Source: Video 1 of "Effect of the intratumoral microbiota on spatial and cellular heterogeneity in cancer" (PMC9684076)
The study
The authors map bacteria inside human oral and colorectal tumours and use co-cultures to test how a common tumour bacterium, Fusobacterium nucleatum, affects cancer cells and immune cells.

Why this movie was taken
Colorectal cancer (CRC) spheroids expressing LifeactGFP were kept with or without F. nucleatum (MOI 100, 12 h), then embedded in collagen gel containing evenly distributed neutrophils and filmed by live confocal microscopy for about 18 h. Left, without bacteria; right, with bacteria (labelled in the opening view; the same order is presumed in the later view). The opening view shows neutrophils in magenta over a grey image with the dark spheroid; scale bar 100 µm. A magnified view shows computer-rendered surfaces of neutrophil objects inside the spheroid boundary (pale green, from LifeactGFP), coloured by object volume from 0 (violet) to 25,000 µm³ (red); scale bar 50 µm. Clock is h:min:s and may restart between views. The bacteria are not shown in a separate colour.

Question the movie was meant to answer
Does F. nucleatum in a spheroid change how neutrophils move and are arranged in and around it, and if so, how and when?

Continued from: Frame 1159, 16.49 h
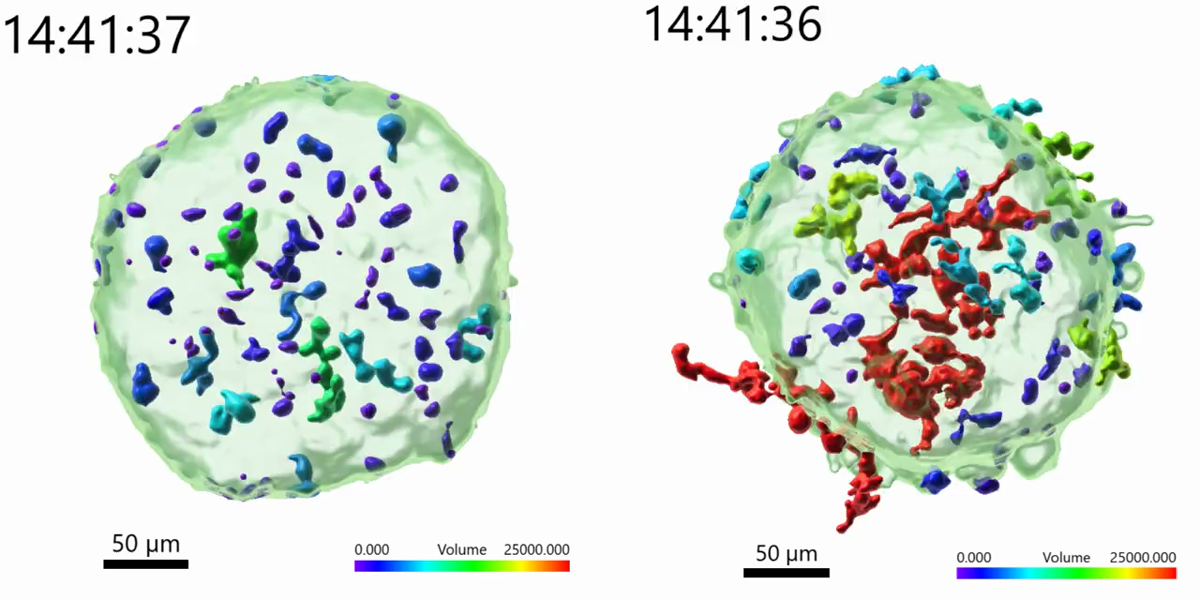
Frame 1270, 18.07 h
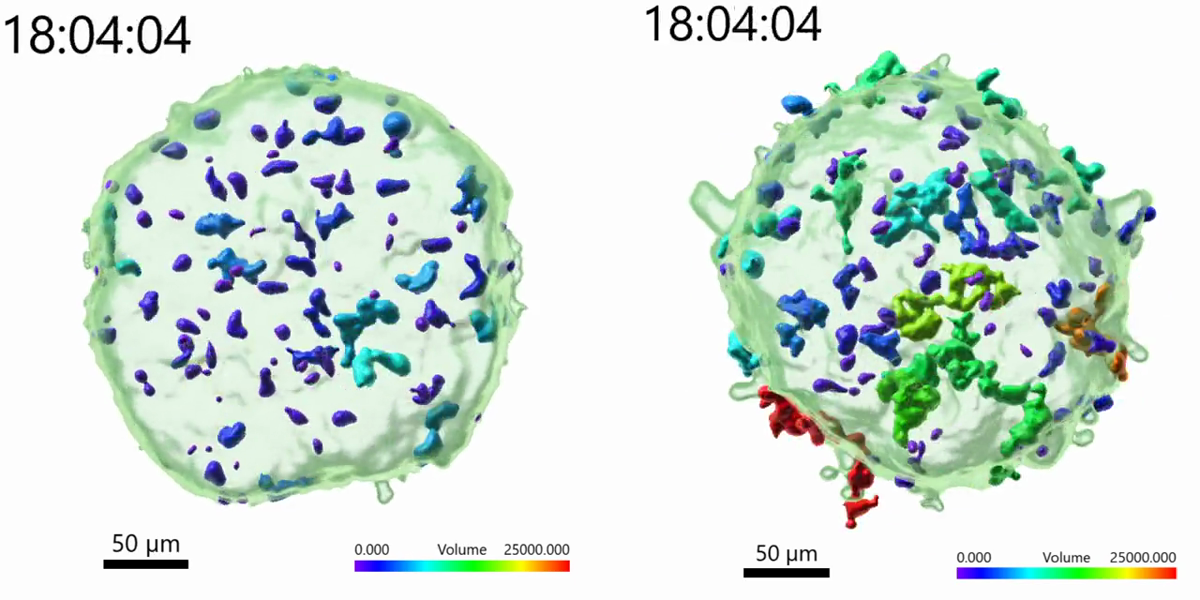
The infected tumour's neutrophil network loosens while its original focus holds. From about 16 h 20 min the lower-body cluster usually stands apart from the central chain and falls from near the top of the scale to roughly 13,000-17,000 µm³, briefly rejoining the chain several times, as late as 17 h 53 min. By 18 h 04 min the upper part has split into medium-sized groups. Neutrophils remain abundant, which suggests that links between crawling cells were lost rather than the cells themselves. A right-flank cluster persists from about 15 h, probably a second anchored focus, whereas lower-left groups vanish and re-form; the long chain there was gone within fifteen minutes.

Without bacteria, the upper-left group stays in place at roughly 12,000-17,000 µm³ until about 16 h 35 min, then shrinks and disperses by about 17 h 50 min, and the tumour ends with mostly separate cells. F. nucleatum therefore seems to promote larger, earlier and more numerous clusters that outlast the others, rather than simple entry, though one spheroid per condition cannot prove it.

The infected tumour's protrusions enlarge, possibly blebs or extending cells, yet both tumours remain largely intact.

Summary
Neutrophils crawl through collagen, gather on both colorectal tumours and form earlier, larger and more numerous clusters on the infected one. By the movie's clock, both tumours carry neutrophils at the start, and the infected one already has small groups. Large clusters build on its flanks between about 1 h 13 min and 2 h 20 min, suggesting self-amplifying recruitment, probably through LTB4 or CXCL8. Flank clusters then turn over, while a lower-body focus, settled by about 3 h to 3 h 30 min, stays in place to the end. From about 10 h branched chains link it to groups above, opening and closing within minutes; after about 16 h 20 min it usually stands apart and is smaller. The stable focus probably surrounds bacteria or damaged tumour cells. The uninfected tumour keeps gaining neutrophils until about 10 h, mainly as separate cells. It is not free of clusters: one group briefly reaches about 24,000 µm³ near 10 h 09 min, and another keeps returning to one site from about 11 h 15 min until about 16 h 35 min before dispersing. Both tumours remain largely intact.

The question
The movie answers in good part. Arrangement differs: infected-tumour neutrophils form more, larger and longer-lasting clusters, clear from about 2 h. The rendered views at 2 h 25 min and 9 h 47 min show this best. Movement differs locally: over the first five hours, a site holding a neutrophil still holds one five to six minutes later more often on the infected tumour (overlap beyond chance 0.60 against 0.37), while the two gels match (about 0.46-0.48). This points to retention at the tumour rather than slower crawling everywhere, although larger clumps raise the value and no cells were tracked. Recruitment itself differs less: the projected area of rendered neutrophils grows about 3.6-fold on both. The infected tumour began with a head start, despite a gel with only about half or less of the neutrophil signal. Clusters also form without bacteria, later and fewer. One smaller, initially more opaque infected spheroid cannot establish bacterial causation, and merged objects may exaggerate cluster size.

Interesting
First, the infected tumour's surface bears projections that roughly double in outline area between 9 h 47 min and 18 h 04 min, with few on the uninfected tumour. In the study's companion film of human spheroids, infected ones shed single cells into the gel while controls spread as a mass, so these may be early invasive protrusions; blebs from stressed cells remain possible. I am fairly sure of the difference, unsure of its cause. Raw LifeactGFP images with a death marker, with and without neutrophils, would test this.

Second, the infected tumour keeps one focus from about 3 h to the end, while margin clusters, some extending into the gel, vanish and re-form; the uninfected tumour's main focus appears only after about 11 h and dissolves. This suggests lasting stimuli inside the infected tumour and transient swarms elsewhere. The pattern is secure for this pair, the cause speculative. Labelled bacteria, single-cell tracking and LTB4- or CXCR2-blocking drugs would separate them.

Third, the infected spheroid widens by about 19% by 14 h 36 min and becomes less opaque, against about 12% for the uninfected one. This could mean swelling, loosening or recovery of growth; the difference is modest, so confidence is moderate. Volume measurements, junction and proliferation markers, and replicate spheroids matched for size would help.

